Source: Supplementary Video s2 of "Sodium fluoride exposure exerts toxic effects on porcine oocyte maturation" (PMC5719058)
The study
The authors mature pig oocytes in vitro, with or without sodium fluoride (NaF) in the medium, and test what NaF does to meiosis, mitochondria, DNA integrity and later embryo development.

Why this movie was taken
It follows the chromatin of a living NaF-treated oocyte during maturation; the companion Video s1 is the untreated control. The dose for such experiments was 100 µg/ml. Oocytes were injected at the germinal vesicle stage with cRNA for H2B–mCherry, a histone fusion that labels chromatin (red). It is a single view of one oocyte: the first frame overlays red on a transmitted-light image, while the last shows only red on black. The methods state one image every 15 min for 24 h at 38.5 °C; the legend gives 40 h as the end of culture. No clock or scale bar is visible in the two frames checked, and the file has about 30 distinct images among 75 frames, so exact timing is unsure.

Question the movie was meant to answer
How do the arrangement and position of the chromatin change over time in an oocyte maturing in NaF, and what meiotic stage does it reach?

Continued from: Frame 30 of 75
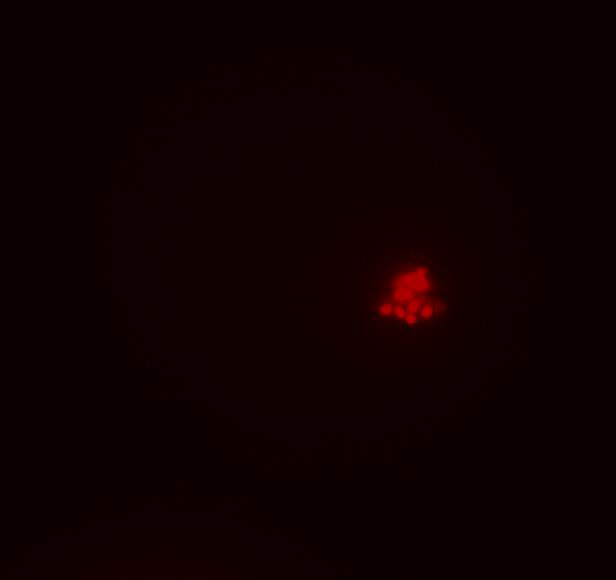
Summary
A pig oocyte resumes meiosis by breaking down its germinal vesicle, condensing its bivalents and gathering them on a microtubule spindle, which normally moves to the cortex and expels a polar body. Frame numbers serve as time, because the interval is unsure; all 75 images are distinct, which at 15 min would be about 18.5 h. In frames 1–3, H2B-mCherry filled an off-centre nucleus. In frames 4–6, chromatin resolved into clumps as the nuclear haze faded, and by frame 7 it formed one compact mass, making germinal vesicle breakdown very likely.

The group stayed compact to frame 13, loosened into about a dozen bodies by frame 20, tightened by frame 24 and fanned out at one end by frame 30. It swung part-way round the cell, first inward and then outward, ending about two-thirds of the way to the cortex. In frames 39–45 elongated bodies lay side by side in a row, as bivalents on a metaphase I plate would. In frames 54–61 the chromatin split into two sets of about equal signal, up to a fifth of the cell's diameter apart, both inside the oocyte. By frames 62–64 they had come back together. The single group then looked like a disc or a bar, depending on the frame, to the end.

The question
The NaF-treated oocyte broke down its germinal vesicle by about frame 7, passed through a long prometaphase I-like state to a loose metaphase I-like plate, and went through an anaphase I-like separation that failed to expel a polar body. The outer set came close to the cortex, but transmitted light showed no furrow or polar body then or in frames 74–75. The oocyte thus ended with all visible chromatin in one group, consistent with the authors' legend that it did not reach metaphase II. It is therefore not a simple arrest in prometaphase I.

In the control movie, chromatin compacted around frames 19–20, loosened, sat close under the cortex, and gave off a polar body at about frames 61–62. The number of frames from compaction to separation was similar (about 42 in the control, 48 here). What differed most was the position of the spindle and the failure to keep one set outside. One oocyte per condition cannot attribute this to NaF.

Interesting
First, two chromatin sets separated inside the oocyte and rejoined. Homologs may have separated on a spindle too far from the cortex for cytokinesis, so that both sets then gathered on one spindle. Alternatively, a spindle may have split without proper homolog separation. In mouse oocytes, anaphase away from the cortex usually gives near-symmetrical cleavage or late migration to the surface (PMC6168559); neither was seen here. Confidence is high for the separation and rejoining, moderate for anaphase I. Labelled tubulin and F-actin, a securin or cyclin B1 reporter, and chromosome counts at the end would separate these.

Second, the chromosomes stopped about two-thirds of the way out by frames 36–55, with a gap of more than half a group-width to the surface, whereas the control's lay nearer the cortex. Weak actin-driven migration could explain this, as could a spindle tilted out of the image plane. Confidence in the position is high, in the cause low. F-actin imaging and z-stacks would test it.

Third, the gathering, loosening and regathering (frames 7, 20, 24) may be ordinary, since the control also compacted and then loosened, and bivalents spread into a belt during prometaphase in mouse oocytes (PMC12457643). Confidence is moderate. Tracking kinetochores in several oocytes of each group would show whether NaF prolongs it.

